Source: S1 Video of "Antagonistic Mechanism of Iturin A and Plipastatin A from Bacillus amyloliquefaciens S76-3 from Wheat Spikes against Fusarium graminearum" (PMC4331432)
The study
The authors isolated Bacillus amyloliquefaciens S76-3 from wheat spikes, purified two of its cyclic lipopeptides, iturin A and plipastatin A, and tested what each does to conidia and hyphae of the wheat pathogen F. graminearum (strain 5035), using light, fluorescence and electron microscopy and time-lapse imaging.

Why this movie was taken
It is the untreated control for two companion movies of hyphae given iturin A or plipastatin A. No antagonistic compound is present. Young hyphae from germinated conidia were kept in half-strength YPG medium and filmed on a glass slide at room temperature. It is a single transmitted-light view (the methods mention Nomarski optics, 20x or 40x objectives), with no stain or fluorescent marker described for the movies. The movie covers 200 min; the methods state 5 frames per second, but many stored frames are repeats, so the real interval is unclear. No clock or scale bar is visible in the frames shown.

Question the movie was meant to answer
How do the shape, width, tips and branches of the hyphae behave over 200 min without any compound?

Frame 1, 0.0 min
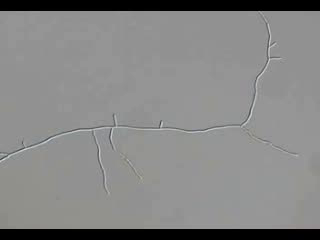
This young Fusarium graminearum mycelium is a network of tubular cells that, in filamentous fungi generally, lengthens only at its tips. Motor proteins carry vesicles of wall-building enzymes along microtubules and actin to an apical cluster, the Spitzenkörper. There, new chitin and glucan wall is laid down while still soft, and turgor pushes it outward; behind the tip the wall cross-links and stiffens, which fixes the width of the tube. A branch starts when a subapical site becomes polarised and builds a new tip, supplied by cytoplasm shared through septal pores. None of this machinery is resolved here, where contrast comes only from refractive-index differences at the cell edges.

With no lipopeptide present, the movie tests whether tips keep advancing, branches keep forming and width stays even, the baseline for judging iturin A or plipastatin A damage.

The mycelium already looks well polarised. One parent hypha of nearly constant width crosses the field and bears side branches ranging from short pegs to long, slender filaments, so branching probably began at different times, although unequal growth rates could also explain this. No swelling, bursting or collapse is visible. The faint stretches of some branches probably lie out of focus. Growth itself cannot yet be judged.

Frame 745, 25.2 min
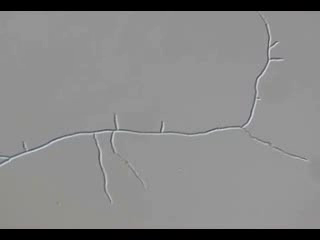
The mycelium is adding wall at many tips at once and has started another branch. Measured from their bases, because the whole hypha shifts slightly, all the clearly visible branches lengthen, the one at the bend roughly twice as far as the two long branches below the parent hypha. The short pegs gain less. Branch bases keep their spacing along the parent, as expected if its wall has already stiffened and extension is confined to the apices. In other filamentous fungi, young branch tips often speed up as they draw vesicles from a longer stretch of cytoplasm, which may explain the slow pegs, although tips growing out of focus would also look short.

A small bud emerges from the side of the upright hypha around the middle of the interval and persists, so a subapical site has probably become polarised there. This supports staggered branch initiation. The hyphae keep an even width, with no swelling or bursting, so the untreated baseline is healthy so far.

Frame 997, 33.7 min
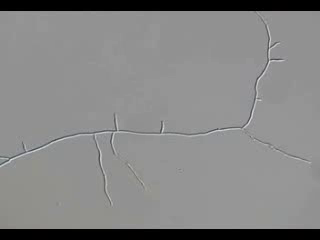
The mycelium appears to be starting a second new branch. On the parent just before the bend, where the wall was smooth early in the interval, a tiny nub rises at about 28 to 30 min and stays. A subapical site has probably become polarised there, although a particle settling on the wall is not yet excluded.

The bud on the upright hypha is now a narrow, persistent side branch, which supports reading it as a true new growth site. The hypha beneath it keeps its width, as expected if the new tip confines wall delivery to its own apex and turgor is not stretching the older wall.

Every branch on the parent is extending. The branch at the bend gains about three quarters of a hyphal width, the two long branches about half, and the pegs about a third each, so the pegs are slower but steady. The newest branch gains slightly less than the pegs. In Aspergillus nidulans a new branch reaches steady speed within 10 to 20 min (PMC9882835), so youth alone probably does not explain the slow pegs; local vesicle supply or growth out of the focal plane could contribute. No tip swells or bursts, so the untreated baseline holds.

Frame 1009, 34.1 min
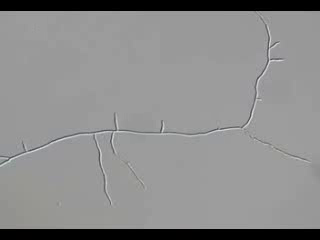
The mycelium shows no measurable growth over these roughly 20 seconds. Every branch keeps its length and heading to within the flicker between frames, including the branch at the bend and the new side branch on the upright hypha. This does not mean the tips have stalled. Fusarium hyphae generally extend by micrometres per minute at most, so wall added in so short a time would probably be too little to see here, and repeated stored frames may shorten the real interval further.

The cells do keep their even width and crisp edges, with no tip swelling, bursting or leaking cytoplasm. Turgor and wall strength therefore appear to remain balanced, as expected without a lipopeptide. The slightly brighter background is probably a lighting or exposure shift, because the hyphae keep their outlines and edge contrast.

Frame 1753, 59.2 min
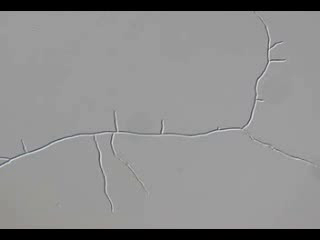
The mycelium keeps extending at its tips, with longer branches gaining most. The branch at the bend advances until its tip reaches the edge of the view, so its speed can no longer be followed. The two long branches below the parent hypha each gain a little more than a hyphal width, about their early pace, and their older bends keep their shape, further evidence that wall behind the apex has set.

The short branches differ. The peg opposite the second long branch, the one farthest from the bend and the side branches on the upright hypha all lengthen by roughly half to nearly a full hyphal width, while the peg nearer the bend gains about a third and seems to pause from about 45 min. Its tip may be receiving or using fewer wall vesicles, but the hyphae look softer late in the interval, so slight upward growth or defocus could also hide its extension.

The nub on the parent just before the bend persists and rises by about a third of a hyphal width. Slow, continued growth at a fixed spot favours a branch initial over an attached particle. Hyphal width stays even and no tip swells or bursts.

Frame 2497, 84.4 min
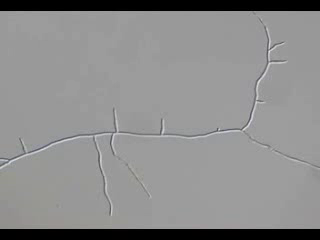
Several tips of the mycelium slow together. The first long branch below the parent, both of the paired side branches and the newest branch on the upright hypha each extend only about half as far as in the previous 25 minutes. The second long branch still gains about a hyphal width, and the peg opposite it and the peg farthest from the bend gain about three quarters each. Nutrients or oxygen may be running down under the slide, but the uneven slowing also fits differences in vesicle supply among tips, and growth out of focus could hide some extension.

The peg nearer the bend lengthens by more than half a width, so its tip is not arrested. Part of the gain in all the pegs comes within the first few minutes as the hyphae return to sharper focus, so some of that wall was probably already built.

The first long branch also changes heading. Its newest stretch no longer slants toward the bend but runs straight away from the parent, while the curve behind it stays in place. Hyphal tips can steer by shifting where vesicles fuse at the apex; the extreme end also moves slightly sideways, so a little bending may add to it.

The nub before the bend barely changes, and no new branch appears. Width stays even and tips remain intact, so growth is slower without signs of wall failure.

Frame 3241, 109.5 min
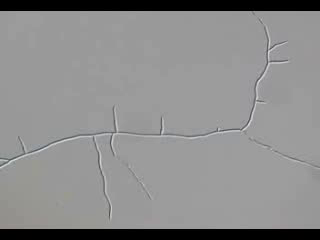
The mycelium keeps adding wall at its tips, and the first long branch below the parent hypha takes the lead. It gains almost a hyphal width; the peg opposite the second long branch and the upper of the paired side branches on the upright hypha each gain about two thirds, and the lower of that pair and the other pegs about half. The renewed pace of these tips weakens my suggestion that growth was being limited mainly by falling nutrients or oxygen; local vesicle supply or growth out of focus may matter more.

The second long branch seems to add less than half a width, but its end is faint and its tip hard to place, so it may be growing out of the focal plane. The gaps in it and in the branch at the bend are probably defocus too, since the stretches beyond stay aligned.

The leading tip holds its new heading while the curve behind it stays put, favouring true steering at the apex over passive bending. The newest branch on the upright hypha gains about a third of a width, and the nub rises only slightly. Width remains even, with no tip failure.

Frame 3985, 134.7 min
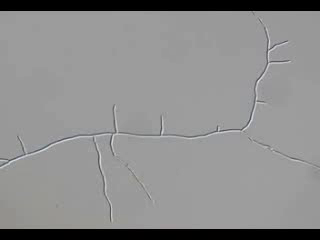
The nub on the parent just before the bend changes from slow to faster growth. From about 110 min it rises roughly three times as fast as before, gaining half a hyphal width and becoming a narrow peg about twice as tall. This makes an attached particle very unlikely. The site was probably polarised early but grew slowly until its tip received enough wall-building vesicles; what released it cannot be seen.

Elsewhere, growth is slow and uneven. The first long branch gains about three quarters of a hyphal width, the paired side branches near the top of the upright hypha about half each, and the older pegs and the newest branch on the upright hypha from a quarter to just under half. The second long branch appears to jump by about a width, but most of this comes in a few minutes around 125 to 132 min after its end had been faint, so part of that wall was probably laid down earlier, out of focus.

The first long branch extends along its new heading, and the curve behind stays within a small fraction of a hyphal width, so its turn was built in at the apex rather than made by later bending. Hyphal width stays even and no tip bursts.

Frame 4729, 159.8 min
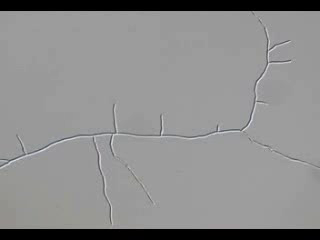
The mycelium is still extending slowly at every tip that can be followed, and the tips are now fairly alike. The first long branch below the parent hypha gains about two thirds of a hyphal width; the second long branch, the pegs, the newest branch on the upright hypha and the upper of the two side branches near its top gain about a third to a half. Only the lower of that pair falls back, to about a quarter of a width, half its previous gain. Because these neighbours share one parent segment, a fall in nutrients or oxygen around them would not easily explain one slowing alone. In Aspergillus nidulans the speed of a single tip varies by only about 10 to 20% (PMC9882835), so this drop is larger than such ordinary fluctuation, although a tip growing out of focus would also look slow.

The peg just before the bend keeps lengthening at nearly the pace it reached after its release, gaining about a third of a hyphal width, so its tip now behaves like an established branch rather than a dormant site.

No new branch appears. The hyphae keep their width and no tip swells or bursts, so slow growth here is not accompanied by visible wall failure.

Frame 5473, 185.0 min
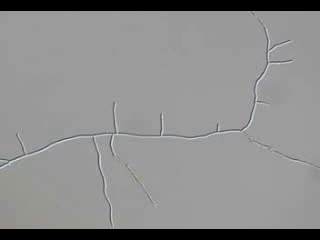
The mycelium keeps extending slowly at existing tips and starts no new branch. The second long branch below the parent hypha gains most, just over half a hyphal width. The first has nearly reached the edge of the view, so its gain is only a lower limit and its growth will soon be hard to follow. The faint stretch in the second is probably out of focus, so its gain may also be underestimated.

The upper of the paired side branches on the upright hypha slows to about a fifth of a width, less than half its previous gain, while the lower holds at a little over a quarter. The two are now too close to rank, so there is no clear exchange of lead between them; each tip seems simply to slow at its own time.

The newest peg, just before the bend, adds about a third of a width, the same as in the previous interval, and the older pegs gain about as much. The newest branch on the upright hypha adds least, and its tip is faint. Older hyphae keep their width and shape, and tips remain intact: the untreated walls still hold turgor while growth stays confined to the apices.

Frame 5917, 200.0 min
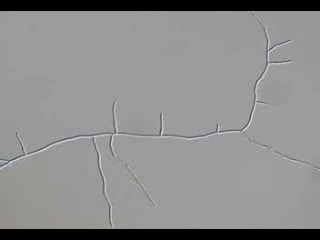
The mycelium shows little growth over these last 15 minutes, and the tips no longer behave alike. The peg farthest from the bend and the peg in the middle of the parent each add about a sixth of a hyphal width, close to their previous pace. The second long branch and the newest peg before the bend add about an eighth of a width or less, well under half their previous pace, so these tips have probably slowed. The first long branch now meets the edge of the view, so its tip can no longer be judged. Because some pegs keep their pace, falling nutrients or oxygen alone would not easily explain the slowing; vesicle supply to single tips, defocus or repeated stored frames could contribute, and changes this small are near the measurement limit.

Slow growth is not injury here: the hyphae keep their width and edges, and no visible tip swells, bursts or collapses. Over 200 minutes, the untreated cells have lengthened existing branches and started two new ones, one on the upright hypha and the slow nub before the bend. Because even this control slows, altered hyphal shape would be stronger evidence of lipopeptide damage than reduced speed alone.

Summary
In filamentous fungi, hyphae grow by delivering wall-building vesicles to the tip, where turgor extends soft wall; wall behind the tip stiffens. Side branches repeat this at new subapical sites. The frames fit this pattern, though no vesicles or septa are resolved. Two branches start early: one on the upright hypha at about 10 min, and a nub before the bend at about 28 to 30 min. Growth is fastest in the first 60 min, when each long branch adds about a hyphal width every 20 min and the branch at the bend, the fastest tip, reaches the edge of the view. Tips then slow gradually: between 120 and 178 min the branches extend at roughly 40 to 70% of their rate in the first hour, the first long branch slowing most. The nub creeps until about 110 min, then rises nearly three times faster and keeps that pace to about 185 min. In the last 15 min the second long branch and the nub slow further, while two pegs keep nearly their earlier pace. Older curves and branch bases keep their shape and spacing along a parent of constant width, although the whole hypha drifts and flexes slightly.

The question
Untreated hyphae keep an even, tubular width, keep intact tips, and extend at their branch ends. The 0, 34.1, 84.4, 159.8 and 200 min frames show branches lengthening while the older hypha behind them keeps its shape. New branching is sparse: one clear branch and a nub are present at 34.1 min, and the nub is a peg by 159.8 min. No visible tip swells, bursts or collapses, whereas the companion plipastatin A movie shows rounded, swollen branch tips. The movie answers clearly for shape and absence of gross damage, but only partly for tips, width and branching. There is no scale bar, the frame timing is uncertain, some tips drift in and out of focus, the parent's leading tip is outside the view, and only one mycelium is shown.

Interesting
First, growth slows without visible damage, and tips do not all slow together. Nutrients or oxygen may run down under the slide, or the medium may dry or cool, but single tips may also lose vesicle supply. I am fairly sure of the slowing, unsure of the cause. Slow side branches are not abnormal in themselves: in Penicillium chrysogenum, branches from the second compartment extend at about 15 µm/h against 79 µm/h for the main hypha (PMC7138781). Repeat the assay in a perfused chamber with timestamps, and refresh the medium midway.

Second, the nub appears, creeps for over an hour, then speeds up. In Aspergillus nidulans a branch reaches steady speed within 10 to 20 min of emerging (PMC9882835), so this delay is long. A polarised site may wait for enough vesicles or for a nearby septum to close. I am moderately sure of the slow phase, because upward growth could hide extension. Z-stacks with FM4-64 for the Spitzenkörper and calcofluor for septa would test this.

Third, all three branches on the upright hypha and the branch at the bend leave its outer side, whereas the parent bears an almost opposite pair. Curvature or septum position might bias branch sites. Confidence is low with so few branches. Map branch sites, septa and curvature across many hyphae, then grow hyphae in curved microchannels.

